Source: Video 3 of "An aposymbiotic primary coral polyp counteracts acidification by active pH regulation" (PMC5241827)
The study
The authors settle larvae of the coral Acropora digitifera on glass-based dishes and image live primary polyps without symbiotic algae from below, to follow the pH of the subcalicoblastic medium (SCM), the calcifying fluid between tissue and substrate.

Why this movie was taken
It follows pH in one polyp (14-18 h after metamorphosis when placed for imaging) when the surrounding seawater is acidified. The water contains HPTS, a ratiometric pH dye that does not cross cell membranes. HCl-acidified HPTS seawater (pH 7.0-7.2), also carrying Alexa Fluor 568 (shown in a separate movie), was added 4 min after the start of recording. Single panel, confocal, 10x objective. Pseudocolour gives total-scale pH (key at upper left: 7.0 blue, through green and yellow, to 9.0 red). Black regions are coral tissue; the area outside the polyp is ambient seawater; SCMs are dye-filled areas within the polyp. The large central patch is not separately identified in the text. One image per min, printed clock about 0:01 to 2:02 (h:min). Scale bar 100 µm.

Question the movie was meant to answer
How does pH in the SCMs behave over time, compared with the ambient seawater, when that seawater is acidified?

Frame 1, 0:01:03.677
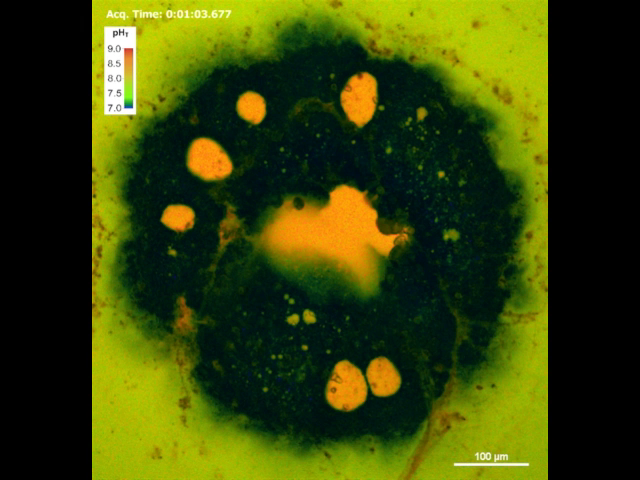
The living base of a newly settled Acropora polyp is seen from below, with calicoblastic cells facing the glass and enclosing pockets of subcalicoblastic medium (SCM), where the first skeleton forms. In corals generally, these cells are thought to raise SCM pH by exporting protons, probably with a Ca²⁺-ATPase exchanging Ca²⁺ for H⁺, which shifts dissolved carbon toward carbonate and favours aragonite. HPTS does not cross membranes, so the dye filling the pockets probably entered between cells, implying that the SCM has some exchange with seawater.

Before the acid arrives, the polyp already holds its SCM alkaline: six sizeable pockets near its margin read roughly 8.3–8.5, against just under 8 in the surrounding seawater. Their similar values suggest regulation across the whole base. Small dye-excluding inclusions in several pockets could be early crystals, though cells or debris are possible. The large central patch is similarly alkaline; its diffuse edge suggests fluid extending out of the focal plane, but whether it is SCM or gastric-cavity fluid is unclear. Scattered specks in the tissue, nearer seawater pH, may be tiny pockets or vesicles.

Acidification at 4 min will test whether the tissue can defend this gradient, or whether leakage pulls SCM pH down with the seawater.

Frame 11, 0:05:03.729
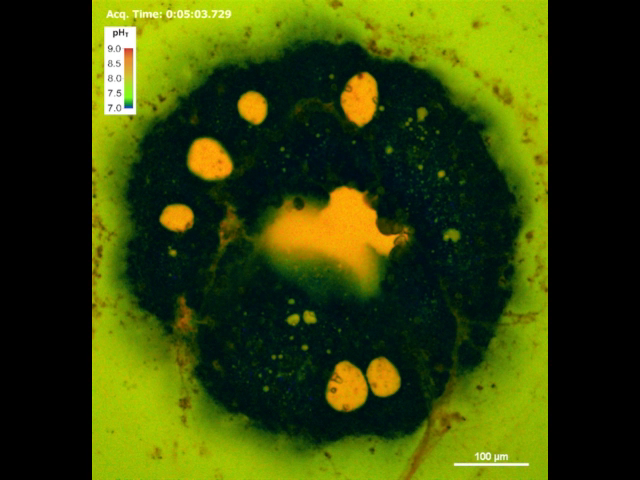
The polyp is still holding its SCM alkaline, and the acid has not reached its base. The Alexa Fluor tracer carried by the acidified water is still absent in the companion recording, and since the clock here started at 1:03, this image falls at about the moment of addition. The surrounding seawater reads only slightly lower than at the first time point, near 7.9.

The six marginal pockets and the central patch read about 8.4, some 0.1 lower than at the start. Seawater drifts down by nearly as much, so a shared dye or imaging drift is likelier than a change in regulation. This is effectively a second baseline. It shows a steady gradient of about half a unit, probably proton removal balancing leakage, but does not yet test that balance. The dark inclusions stay in place within their pockets, which fits attached crystals better than drifting debris.

The polyp's thin outer margin draws in slightly, by less than 10 µm almost everywhere. Gentle contraction or shifting of the edge tissue probably explains this; as it develops gradually and before the acid, it is not an acid response.

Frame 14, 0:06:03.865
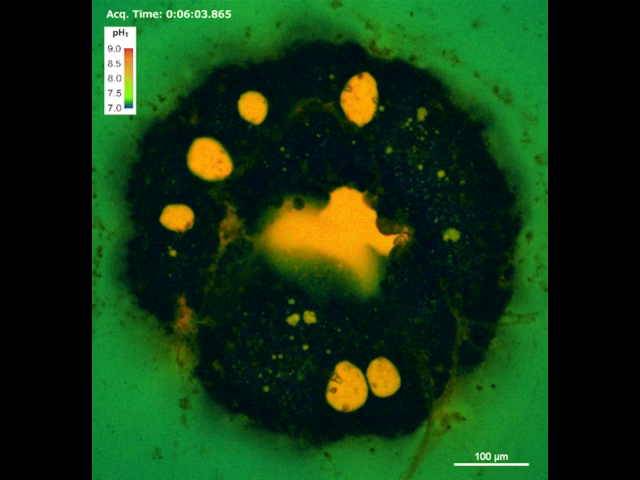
The acid has now reached the polyp's base but not yet its SCM. Within one minute the surrounding seawater falls from about 7.9 to roughly 7.15, close to the added water, while all six marginal pockets stay near 8.4. The pH difference more than doubles to about 1.25 units, well over tenfold in proton concentration.

This rules out rapid, open exchange between SCM and seawater. In the companion recording the Alexa Fluor tracer likewise fills the bath at this moment but is undetectable in every pocket. The cell layer and its junctions probably make entry slow, with SCM buffering and continued proton export helping; one minute cannot separate these. The central patch is also unchanged and tracer-free, so it is not freely open to the bath, although gastric fluid behind a closed mouth would look similar.

The small specks keep their pH, near the former seawater value, so they too are shielded for this minute. Fluid around the strand at the marginal notch still reads higher than the bath, perhaps through trapped mucus, though autofluorescence could bias it. The polyp shows no obvious contraction.

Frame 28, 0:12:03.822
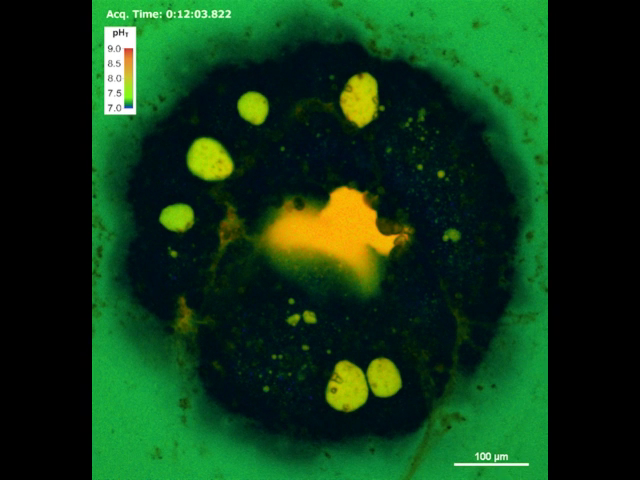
The SCM acidifies within a minute of the acid's arrival, so the tissue slows and limits the challenge rather than excluding it. All six marginal pockets have lost about 0.2 unit by 7 min, reach their lowest values near 10-11 min, then level off well above the bath at about 7.15. In the companion recording the Alexa Fluor tracer enters the same pockets, reaching roughly two-thirds of its later plateau by 12 min. HPTS and Alexa do not cross membranes easily, so fluid probably leaks between cells. The pH falls ahead of the tracer, however: the middle and lower pockets lose 0.2 unit before more than a few per cent of the dye has arrived. CO₂, formed when HCl meets seawater bicarbonate, could do this by crossing the cells.

The pockets now diverge: the outermost of the three neighbours settles near 7.7, the other two near 7.85-7.9, the lower pair near 7.9 and the inclusion-rich upper pocket near 8.0. Leak, buffering or proton export probably differs locally. The tiny spaces acidify too, so they are not closed off. All pockets but the outermost already edge upward, perhaps as proton removal begins to overtake entry.

The central patch dips by only about 0.1, to 8.3, and starts to recover, although tracer begins to enter it two to three minutes after the pockets. It is therefore exposed, but better buffered or more strongly regulated. The open fluid at the marginal notch has nearly equilibrated with the bath.

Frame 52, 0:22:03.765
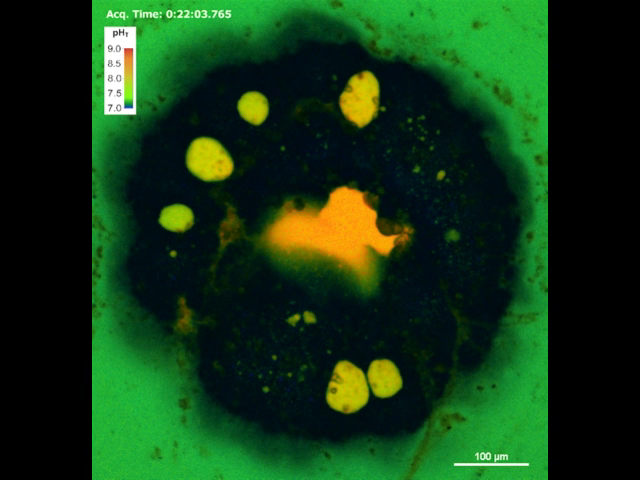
The calicoblastic tissue is now slowly realkalinising its SCM while the acidified seawater remains outside. The inclusion-rich upper pocket climbs to about 8.1, and the middle trio pocket and the lower pair to about 8.0. The uppermost trio pocket reaches about 7.95, and the outermost stays lowest, near 7.8. The bath rises only slightly, to just under 7.2, so the SCM remains well above it.

This recovery is strong evidence for active regulation. By now the Alexa Fluor tracer in the companion recording has nearly reached its plateau in all six pockets and in the central patch, so their fluid has largely exchanged dye with the acidified bath, yet pH is 0.6 units or more higher. Net proton removal probably now exceeds acid entry. Sustained or increased export, for example by Ca²⁺/H⁺ exchange, would do this, although falling CO₂ influx could contribute.

The large pockets barely change shape, but several tiny ones dim, deform or disappear, including one near the paired pockets below the centre. They may be collapsing, merging or leaving the focal plane. The central patch has returned to about 8.45.

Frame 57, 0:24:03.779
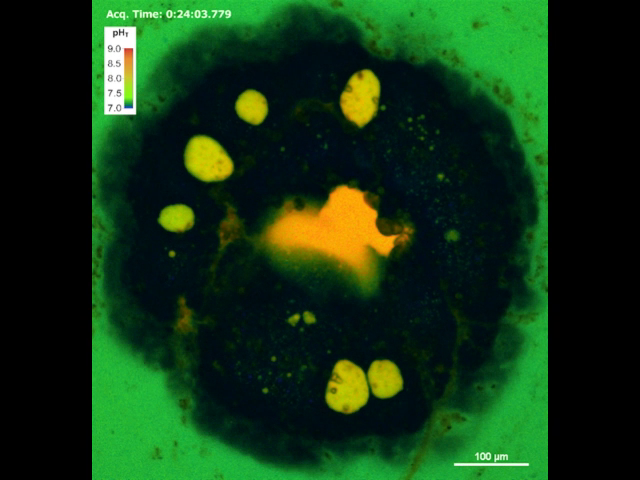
The polyp is spreading its outer margin over the seawater-filled space around its base, while its SCM continues to recover slowly. The formerly hazy rim becomes a darker, lobed skirt around most of the circumference, moving outward by some 10-25 µm in places, much of it within the first minute. That is too fast for growth; the edge tissue probably relaxes, or is inflated by internal fluid, and lowers toward the glass, displacing dyed seawater. This partly reverses the earlier drawing-in, but one cycle cannot be tied to the acid.

The two upper trio pockets are stretched outward by about 2-3 µm. The outermost and uppermost trio pockets edge up, to nearly 7.9 and 8.0; the others hold near their previous values, with the bath just under 7.2. The absence of a pH dip suggests that the spread itself does not flush a burst of seawater into the SCM.

Two tiny pockets between the centre and the margin shut down in turn: the fainter is lost first, then its neighbour shrinks to a speck. Nearby specks stay visible, so local collapse or drainage is more likely than a general focus shift. The central patch stays near 8.4.

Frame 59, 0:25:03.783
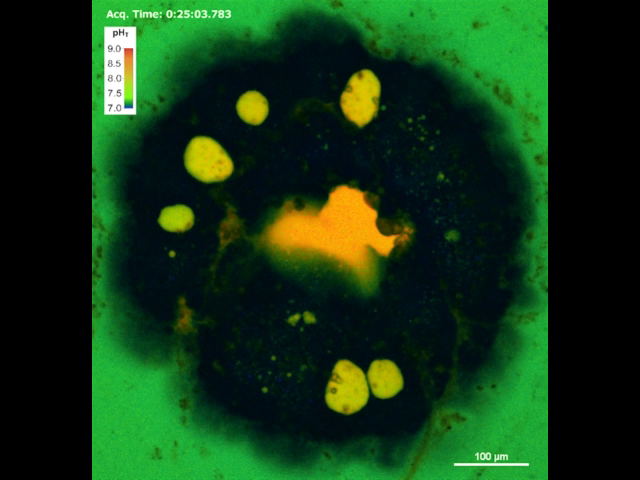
The polyp is reversing its recent spread: the outer edge draws back or lifts off the glass within this minute. The sharply lobed, partly see-through skirt loses its outline around most of the circumference and becomes a softer, darker rim, withdrawn by roughly 5-15 µm in many places. Together with the earlier movements, this points to contraction and relaxation of the free margin, or pulses of internal fluid pressure.

The two upper pockets of the trio shift back inward by a micrometre or two, so edge movement is mechanically passed to the calicoblastic layer. SCM pH nevertheless holds over this minute, with the outermost pocket still lowest and the bath near 7.15-7.2. There is thus no immediate burst of acid entry, although the Alexa Fluor tracer has already shown that the pockets exchange slowly with the bath.

One more tiny pocket, between the central patch and the trio, disappears, probably by collapsing or leaving the focal plane.

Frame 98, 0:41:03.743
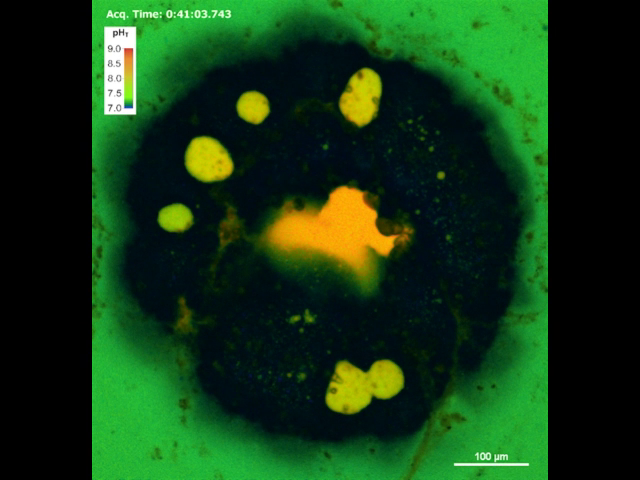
The calicoblastic layer briefly loses ground on pH after the margin's contraction, then settles while remodelling its SCM compartments. Between 26 and 28 min the outermost trio pocket falls from about 7.9 to 7.75 and the uppermost from about 8.0 to 7.9, then both largely recover by 32-33 min. The other pockets dip less, little more than a small shift seen in the central patch too. Stretch and recoil may have let in more acid or slowed proton export, but one event cannot show it.

The thin tissue partition between the paired lower pockets opens between about 35 and 38 min, and their fluid becomes continuous. The cells there probably lost their hold on the glass or drew aside. The joined pocket keeps two lobes with a narrow waist, so surrounding tissue still resists rounding, and its inclusions stay put, again suggesting attachment. No pH dip accompanies fusion, so the opening did not admit the bath; the two already had nearly equal pH.

Recovery has otherwise stalled near 7.8 in the outermost pocket and 8.0-8.1 in the rest, against a bath just under 7.2, probably because proton removal now roughly balances acid entry. Opposite the trio, one tiny pocket that had shrunk refills and becomes compact and round, while a hazier neighbour shrinks and the speck below the trio disappears. These opposite fates suggest local filling and drainage. The central patch stays near 8.4.

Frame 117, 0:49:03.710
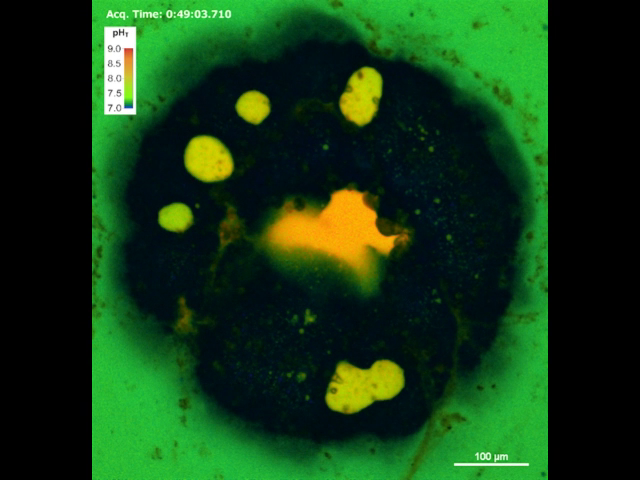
The calicoblastic layer keeps reshaping its SCM spaces while their pH stays essentially steady. The fused lower pocket widens at its waist by about a quarter, from roughly 34 to 43 µm, as the notches between its lobes fill in. The remaining partition is probably retracting under tissue tension and fluid pressure, making one broader compartment whose lobes still follow local attachment. Its inclusions stay near their places, and its pH shows no lasting dip.

On the side opposite the trio, the tiny pocket that had recently refilled shrinks by about 43 min and is gone by 45, while nearby specks persist. That favours local closure or drainage over a focus shift, and shows that such a space can empty and refill more than once.

The outermost trio pocket stays lowest, near 7.8, while the other large pockets now cluster at 7.95-8.0, the inclusion-rich upper pocket having slipped down to join them. With the bath near 7.2, proton removal and acid entry probably remain balanced. By the end, the margin nearest the lost pocket begins to edge outward by a few micrometres. The central patch stays near 8.4.

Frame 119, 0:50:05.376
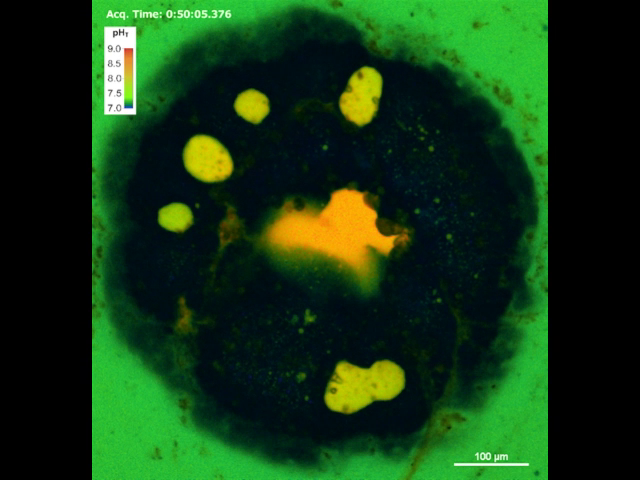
The polyp repeats its outward spread, this time around most of the margin and within a single minute. The hazy rim becomes a sharply lobed skirt that reaches roughly 10-20 µm farther over much of its length and about 30 µm farther at the marginal notch, much of which it covers. The dark basal edge barely moves, so the free lip probably lowers and extends over the glass while the attached base stays anchored. Such speed suggests muscle relaxation or inflation by internal fluid, not growth. The skirt still looks partly dyed, probably because a thin seawater film remains beneath it, although the thick optical section could add to this.

The two upper pockets of the trio again shift outward by about 2 µm, and the uppermost becomes slightly angular, showing that the pull reaches the calicoblastic layer. SCM pH, the bath near 7.2 and the central patch do not visibly change, so the spread itself brings no burst of seawater into the pockets.

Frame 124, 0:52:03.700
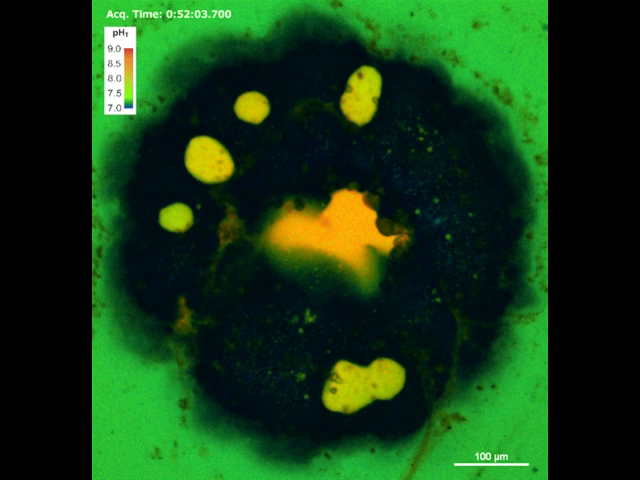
The polyp holds its second large spread for about a minute, then contracts its free margin. At 51 min the skirt still covers the notch and most of the rim. By 52 min the notch has reopened, by up to about 35 µm, and the lobed outline has drawn back and softened into haze at several other places at once. Just inside, the tissue excludes more dye, so the lip is probably folding into a thicker rim and lifting off the glass, through muscle contraction or loss of internal fluid pressure. This spread, like the one near 23-24 min, lasts only a minute or two. Two pulses about 27 min apart hint at a slow rhythm but cannot establish one.

The two upper trio pockets slip back inward by a few micrometres and the uppermost rounds up again, an elastic response to the released pull. A tiny pocket between the central patch and the upper pocket fades out, probably by closing. SCM pH, the bath and the central patch hold steady through the contraction itself.

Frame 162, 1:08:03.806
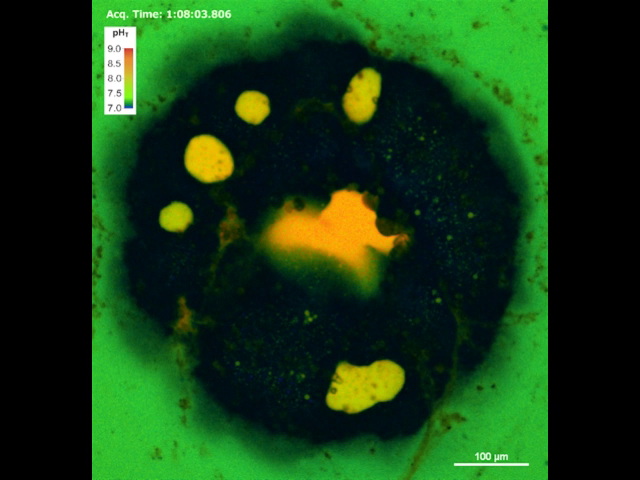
After a small setback, the calicoblastic layer resumes realkalinising its SCM against a bath near 7.2. In the two minutes after the margin's contraction the outermost trio pocket falls from about 7.85 to 7.75 and the others dip by a few hundredths, barely more than the central patch. This resembles the fall after the first pulse, so contraction may briefly favour acid entry or slow proton export. After about 58-60 min all rise: the middle trio pocket to nearly 8.2, the uppermost and the inclusion-rich upper pocket to about 8.1, the fused pocket only to about 8.0, and the outermost to 7.9-7.95, still lowest. Such different rates suggest that proton export again outpaces acid entry by locally different margins, although tightening junctions or declining CO₂ influx could contribute.

The cells also redistribute fluid. The fused pocket fills in at its waist while its inclusion-bearing side retracts, the inclusion-rich upper pocket loses about a sixth of its area, and the middle trio pocket keeps enlarging. Near the end a tiny space reopens at the site opposite the outermost trio pocket where one emptied near 45 min, so these closures are reversible. The margin on the side opposite the trio draws in by about 10 µm, mostly by 60 min, then holds. The central patch stays near 8.4.

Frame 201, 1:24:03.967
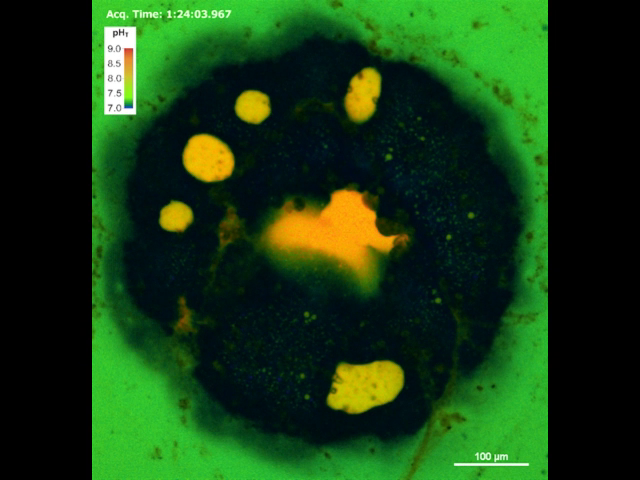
The calicoblastic layer keeps realkalinising its SCM although the bath stays near 7.2. The middle trio pocket approaches 8.3, close to its starting value, while the uppermost and outermost reach about 8.15, the outermost rising mainly after 80 min. The fused pocket lags near 8.05, so the outermost is no longer the lowest. Recovery rates differ locally, and sustained proton export probably drives them. The inclusion-rich upper pocket does not rise smoothly: it swings up to about 8.25 near 76 min, falls back by 79 and ends near 8.2, a first sign of oscillating regulation. Its inner end usually reads slightly higher, most weakly at that peak. Diffusion should erase such a difference within seconds, so if it is real, it needs continuing local proton removal; fluid overlapping out of focus could also mimic it.

The fused pocket's waist fills in further, rounding it toward a single compartment, and the middle trio pocket continues to enlarge. Two isolated tiny pockets vanish, one inside the notch between about 78 and 81 min and one, only recently refilled, opposite the outermost trio pocket by 84, while their neighbours persist, again favouring local closure or drainage.

At 84 min the free margin between the outermost trio pocket and the notch has extended by 10-15 µm as a thin, defined skirt, probably starting another pulse. The central patch is unchanged.

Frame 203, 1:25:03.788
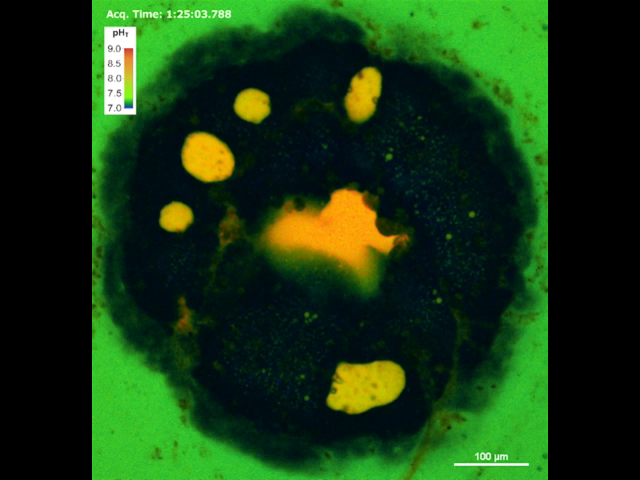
The polyp makes its third broad outward pulse, confirming that the local skirt in my last note was an early stage. Within one minute, hazy rim becomes a defined, lobed skirt around nearly the whole circumference, reaching roughly 10-20 µm farther in many places and about 30 µm at the notch, and extending beside the strand near the fused pocket. Muscle relaxation or inflation by internal fluid probably lowers the free lip toward the glass, since the attached basal edge moves little. Broad pulses near 23, 50 and 85 min are unevenly spaced, which suggests intermittent activity rather than a fixed rhythm.

The two upper trio pockets shift outward by about 2-3 µm, and tiny pockets on the opposite side move slightly the other way. This fits gentle radial stretching of the calicoblastic layer better than drift of the whole polyp. SCM pH, the bath near 7.2 and the central patch show no clear change, so the stretch itself brings no burst of seawater into the SCM.

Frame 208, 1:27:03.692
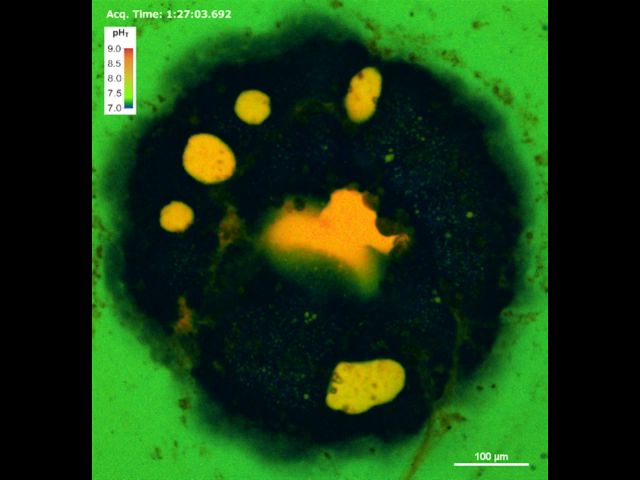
The polyp ends its third spread by contracting its free margin, first at the notch. At 86 min the skirt has cleared part of the notch while most of the rim is still extended. By 87 min the lobe toward the trio has also drawn back, and the rim has retreated by roughly 5-15 µm and softened to haze around most of the circumference, consistent with the lip lifting and folding. The lip may be held least firmly at the notch, or contraction may start there.

The two upper trio pockets slip inward by about 2-3 µm, and a tiny pocket on the opposite side shifts inward too, so the calicoblastic layer recoils from both sides. Another tiny pocket nearby fades almost completely. Some earlier losses also accompanied margin movements, so squeezing may drain the smallest spaces, though others closed between pulses.

The outermost trio pocket keeps rising, to nearly 8.3, and the other SCM pockets and the central patch hold their pH against a bath near 7.2, so recoil causes no immediate acidification.

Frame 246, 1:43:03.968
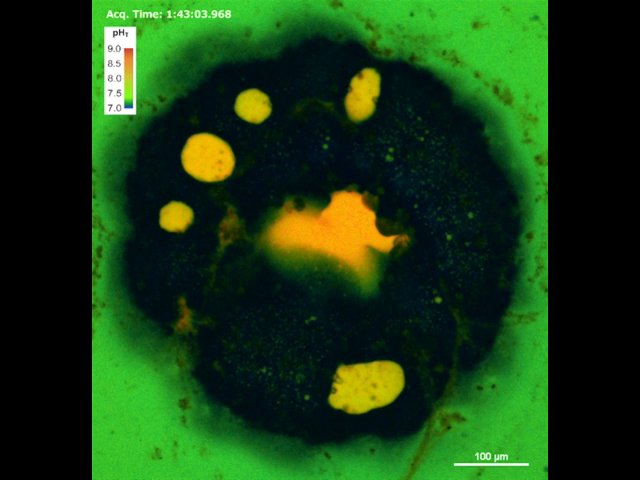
The calicoblastic layer has regained alkaline SCM, but acidification follows the contraction and then neighbouring pockets go separate ways. Between 87 and 88 min every large pocket loses about 0.05-0.1 unit, roughly in step with a smaller shift in the central patch, as after the earlier pulses. The outermost trio pocket falls much further, from nearly 8.3 to 8.0 by 92 min, then climbs to about 8.35 by 100 min and slips back to 8.15, while the bath stays near 7.2 and the middle pocket at 8.2-8.25. Recoil may briefly admit acid or slow export. The later local swing, with no contraction, suggests bursts of proton export against continuing acid entry; brief changes in leak or mineral deposition could also contribute. The uppermost and fused pockets end near 8.05-8.1, so recovery is neither uniform nor one-way.

The free margin returns to its usual haze by about 88 min, with no new broad pulse evident.

Several tiny spaces become more distinct, including the one that had almost vanished opposite the trio, while a pair below the central patch flattens and dims. Contraction therefore probably squeezed that space reversibly. In other A. digitifera primary polyps, small SCM pockets also contract and recover over tens of minutes [PMC5627507]. The central patch otherwise stays near 8.4.

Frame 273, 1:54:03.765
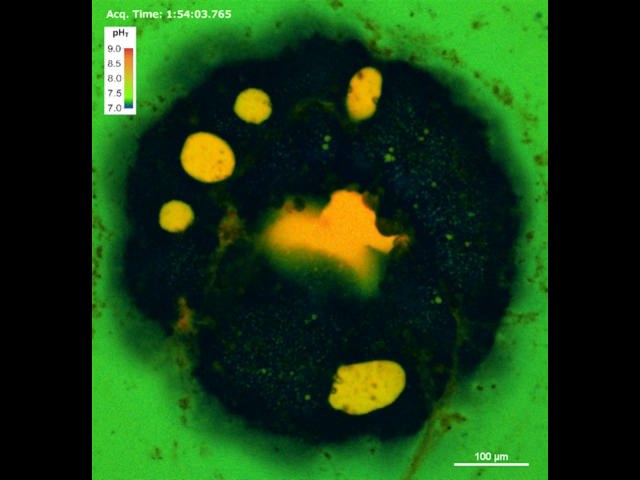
The calicoblastic layer keeps its SCM alkaline against a bath still near 7.2, but pH swings in neighbouring pockets are out of step. The outermost trio pocket rises again from about 8.1 to 8.35 near 110 min, then returns to 8.15. Counting its highs near 87 and 100 min, its peaks are now roughly 10-13 min apart, which makes an oscillation plausible. The inclusion-rich upper pocket reaches about 8.25 near 108 min, dips just as the outermost peaks, and recovers to nearly 8.3 by the end. This mismatch argues against an imaging-wide artefact or a shared bath effect. Local bursts of proton export probably oppose continuing acid entry, though brief leaks or mineral deposition could help lower pH between them.

The middle trio pocket stays near 8.25-8.3 and continues to enlarge; the fused pocket stays near 8.1. Several tiny spaces between the upper pocket and the central patch become clearer, probably by filling, while another nearer the margin fades, so small-scale remodelling continues. The margin makes no broad pulse, so the pH swings need no large contraction. The central patch is unchanged.

